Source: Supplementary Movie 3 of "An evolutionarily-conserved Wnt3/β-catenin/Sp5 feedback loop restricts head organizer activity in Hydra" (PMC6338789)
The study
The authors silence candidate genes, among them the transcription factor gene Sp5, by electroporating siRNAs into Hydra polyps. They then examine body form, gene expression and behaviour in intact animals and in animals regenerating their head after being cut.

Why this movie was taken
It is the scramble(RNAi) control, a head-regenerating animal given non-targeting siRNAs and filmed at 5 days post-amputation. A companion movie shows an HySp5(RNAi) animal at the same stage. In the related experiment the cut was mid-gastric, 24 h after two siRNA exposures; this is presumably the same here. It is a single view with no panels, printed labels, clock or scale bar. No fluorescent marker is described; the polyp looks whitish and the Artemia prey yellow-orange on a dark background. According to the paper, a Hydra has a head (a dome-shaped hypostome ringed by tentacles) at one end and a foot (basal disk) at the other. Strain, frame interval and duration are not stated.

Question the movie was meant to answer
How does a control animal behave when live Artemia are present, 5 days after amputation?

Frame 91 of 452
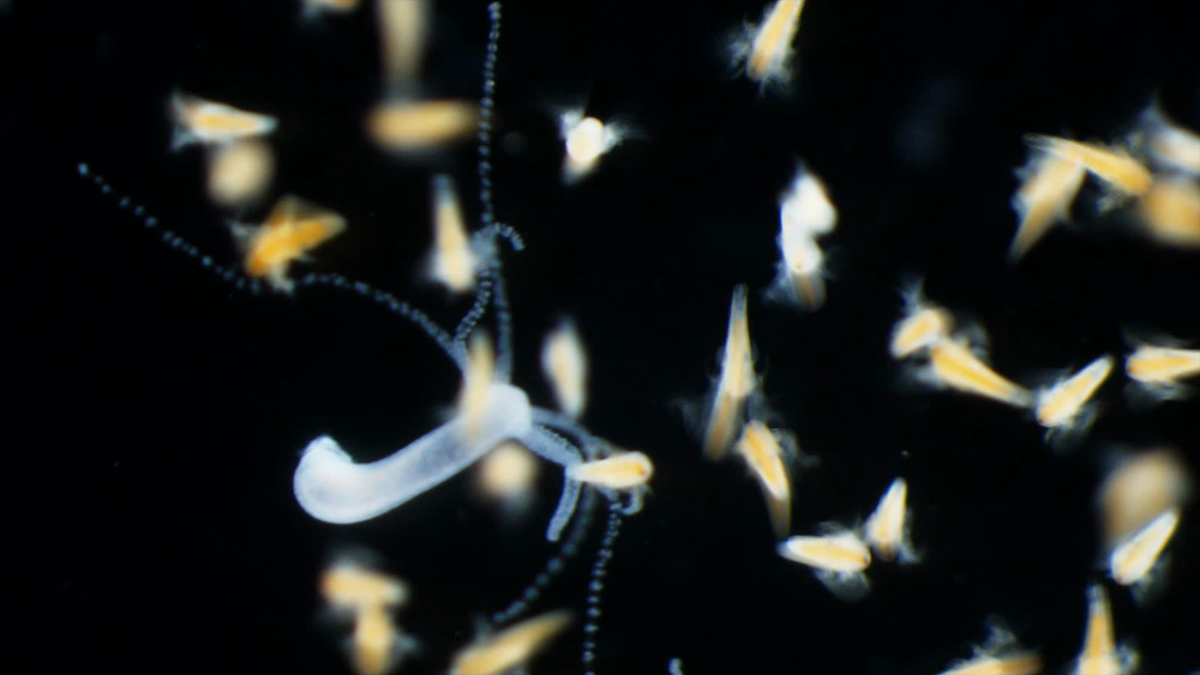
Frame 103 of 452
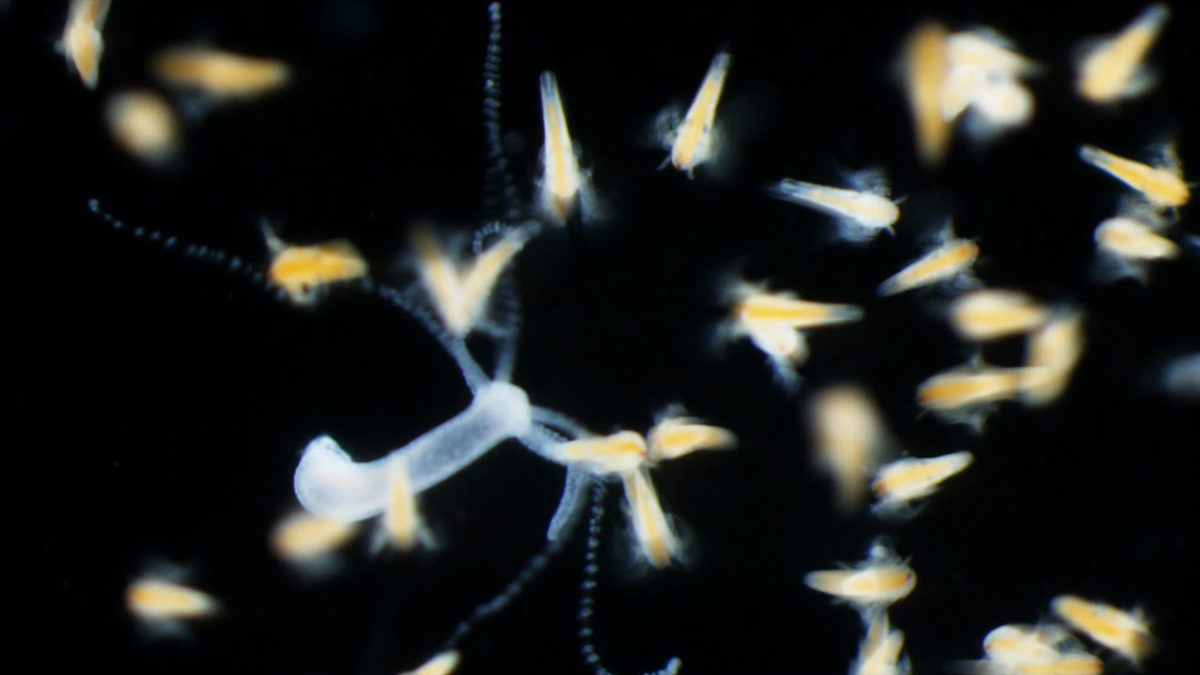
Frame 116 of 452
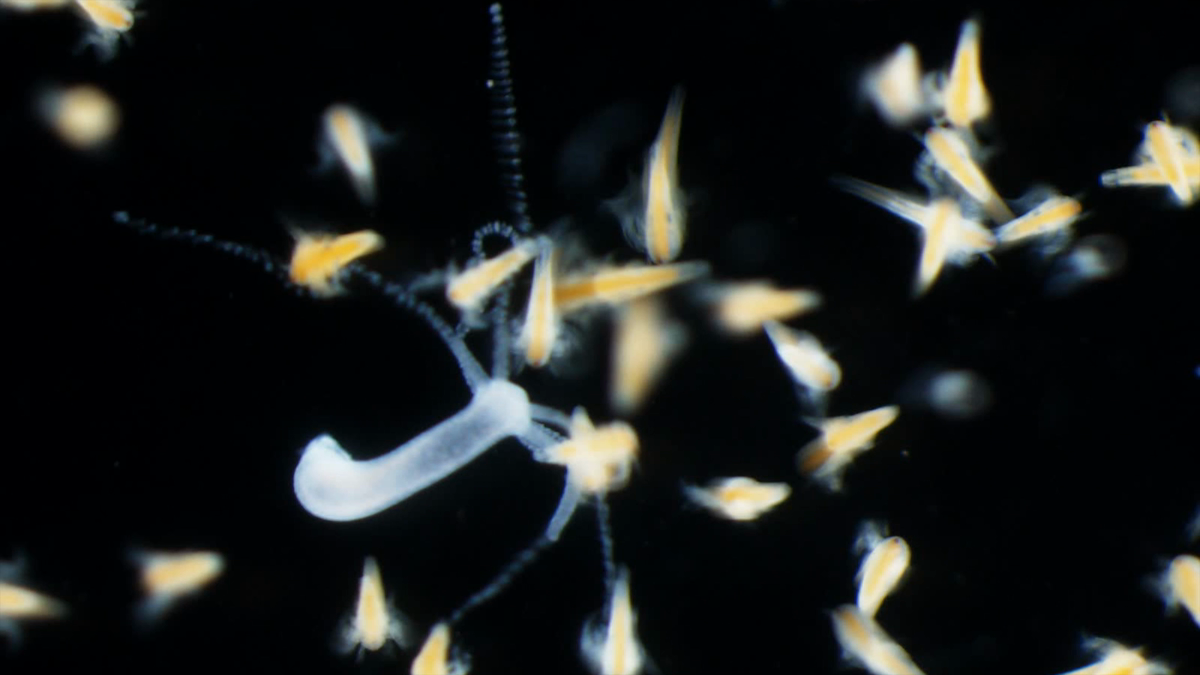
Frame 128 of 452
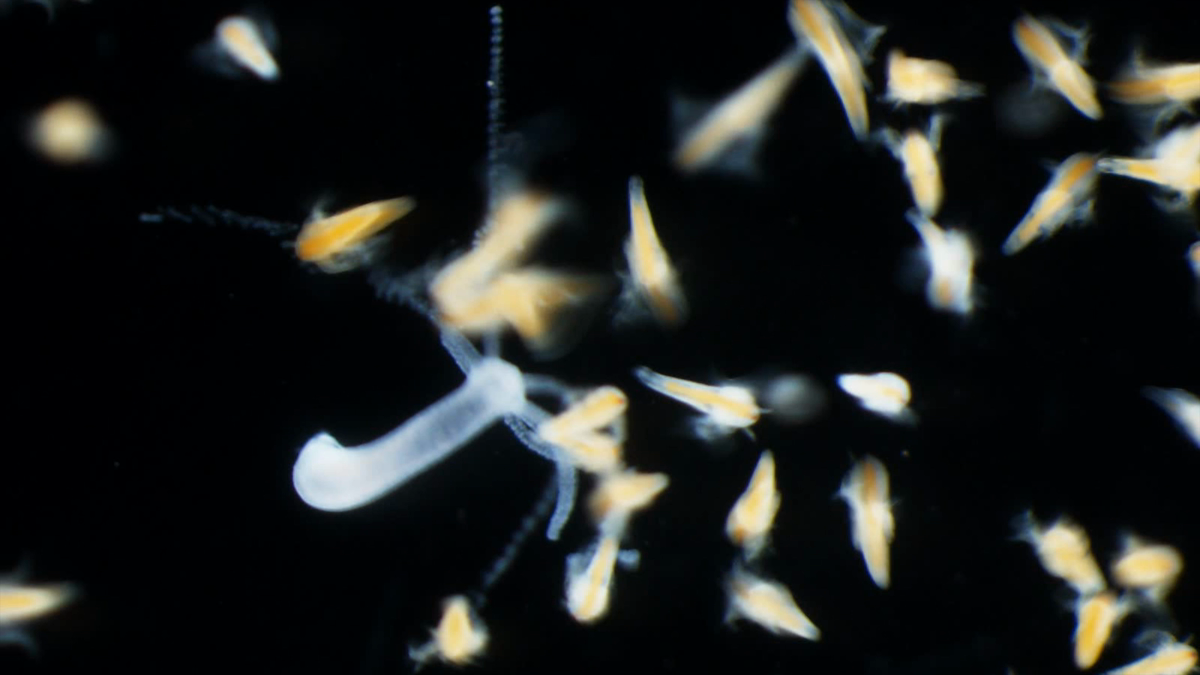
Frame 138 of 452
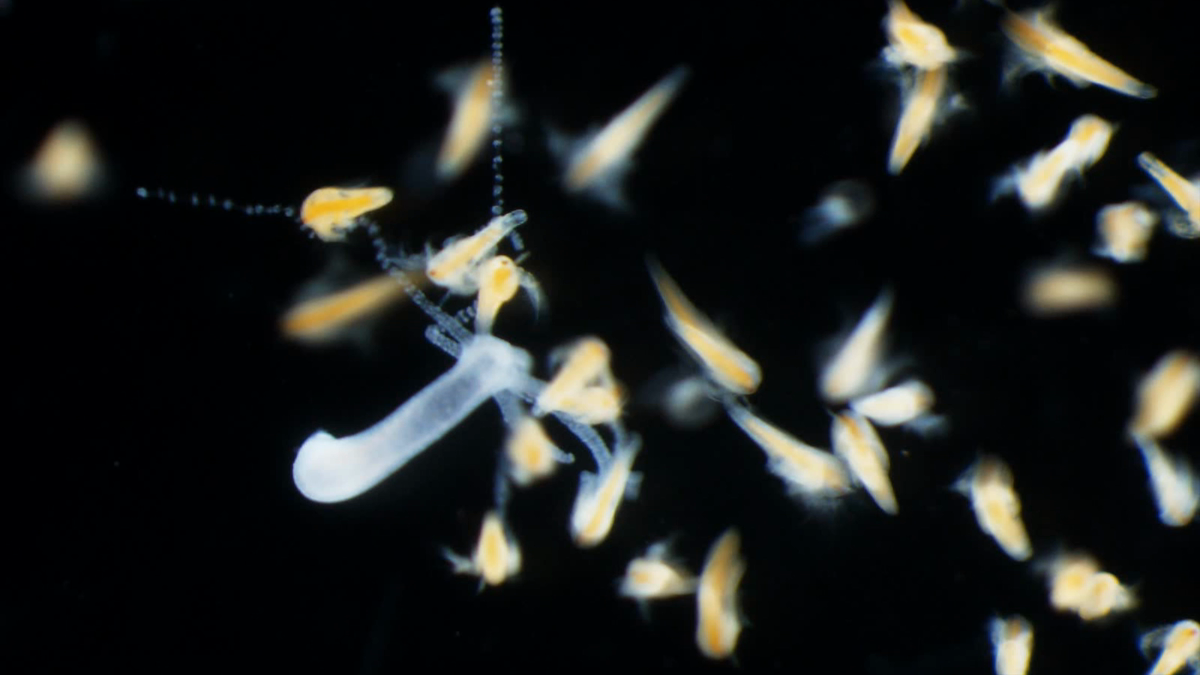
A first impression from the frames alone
A loaded tentacle keeps its outer stretch extended beyond the first prey and probably uses it for a second capture. Seen: from about frame 91 a nauplius stays partway along this tentacle. By 167-185 the prey is near the head and the inner part is arched with crowded beads. The stretch beyond the prey stays long, with separate beads, until about 245-252. At about 252-275 another nauplius reaches that outer stretch and ends near the cluster while the exposed stretch shortens. Established: tentacle beads largely reflect battery-cell clusters, so their spacing can indicate local stretch. Inference: contraction may be confined to the part between prey and mouth, leaving the outer part relaxed and armed. One tentacle could then hold and fish together, with the contracting part set by where prey touches. Depth, overlap and drag from struggling prey are alternatives.

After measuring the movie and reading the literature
One Hydra tentacle reels prey, tip stays out
In one of the two prey-laden tentacles that could be measured in a single control Hydra, the part between a shrimp larva and the mouth drew in while the outer part kept its original length and then caught a second larva.

A Hydra brings prey to its mouth by shortening the tentacle that caught it. Must the whole tentacle shorten? The evidence here is 1 of 2 measurable loaded tentacles in one control animal, and the second one went the other way.

The decisive tests, muscle calcium on both sides of the prey and prey placed at set positions, cannot be run on this movie. Cause and mechanism are therefore untested.

What is seen: one long tentacle is bare at frames 60-78 and carries a nauplius from about 91. Its unevenly spaced battery-cell beads act as a ruler. The outer six beads span 88-89 px before capture and 87-91 px in all ten loaded frames measured up to 238. The gap pattern matches frame 78 at r=0.92-0.99, although chance windows reach 0.91, so continuity between frames matters too. Meanwhile the path from the sixth bead to the base falls from 324 to about 150 px.

The inner result is the weaker half. The path is two-dimensional and crosses prey by a chord, and the visible inner gaps fell only from 12.6-14.5 px to mostly 11-12.6 px, with 14.0 at frame 162. A second nauplius also touches the inner part at about 138-172. Inner shortening may thus owe something to that contact, to a contraction starting at the base, or to depth.

The exposed outer part does shorten early, but because prey covers more beads. Tension is an unlikely cause of its steady spacing, which persists when the tip is slack and the prey is parked. At about 243-249 a nauplius sticks near the tip and is drawn in by 275. Remaining gaps are then mostly about 8 px against 14-16 px before, with one 13 px reading at 268 where peaks were missed. So the second capture is seen; local contraction on that capture is likely but not bead-matched.

The neighbouring upright tentacle crowded beyond its prey, from about 9 px to 6.5 px at frame 160, with unreliable blurred readings between. Outer relaxation is therefore not a rule. No other movie repeats it: 0 of 3, with Movies 2 and 4 not testable. File frames are doubled, so durations are unknown.

The paper uses feeding only to show that heads work. The nearest opened paper, on Cladonema, describes tentacle retrieval, but the passages read do not compare the two sides of prey. I found no printed account of this, within open literature read by passages.

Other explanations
(a) Contraction starts at the base or head during feeding, wherever prey touches: about 0.3. For: crowding clearest near the base. Against: nothing decisive.
(b) A second nauplius touching the inner part (about 138-172) caused the inner shortening: about 0.2. For: direct contact seen. Against: the inner part had already begun to shorten by about 138 (272 vs 324 px), though contact may have begun a little earlier.
(c) Depth and hidden slack explain much of the inner shortening: about 0.2. For: inner gaps changed little. Against: basal crowding; prey ends at the head. It does not explain the constant outer spacing.
(d) Drag or tension holds the outer part out: about 0.1. Against: spacing unchanged when slack.
(e) Outer part unresponsive: about 0.05. Against: its exposed part later crowded.
(f) Later shortening is cover by prey or pull from the inner part: about 0.15; beads were not matched.
(g) Outer part is another tentacle: about 0.02.
These overlap, so they do not sum to one.

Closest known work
Nearest, opened: PMC11985073, Cladonema jellyfish. Same: a tentacle contracts to retrieve prey, and isolated tentacles can do it. Left as new: in one Hydra tentacle, outer spacing stays constant beyond the prey while the inner path shortens, followed by a second capture on the outer part; the passages read do not compare the two sides of prey.
PMC10770230 (opened), Hydra review: catches multiple prey and brings them to the mouth; no within-tentacle account in passages read.
PMC8324302 (opened): tentacle pulses in Hydra; no prey test in passages read.
PMC10942621 (opened): nerve net anatomy; no local contraction result in passages read.
Papers were read by keyword passages, not in full, and older Hydra feeding work was not reachable.

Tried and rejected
Exposed outer length as a contraction measure (prey covers a changing number of beads). Inner bead gaps as proof of inner contraction (change too small). The earlier neighbour comparison of 10 vs 6.3 px (unequal bead sets), replaced by first-five gaps. Speed of the neighbour's retraction at 149-150: frame difference 24.7 against about 16, so a skipped frame is possible. Times in seconds: not assignable. Motion-streaked frames 85, 97, 110, 128, 193 were left out.

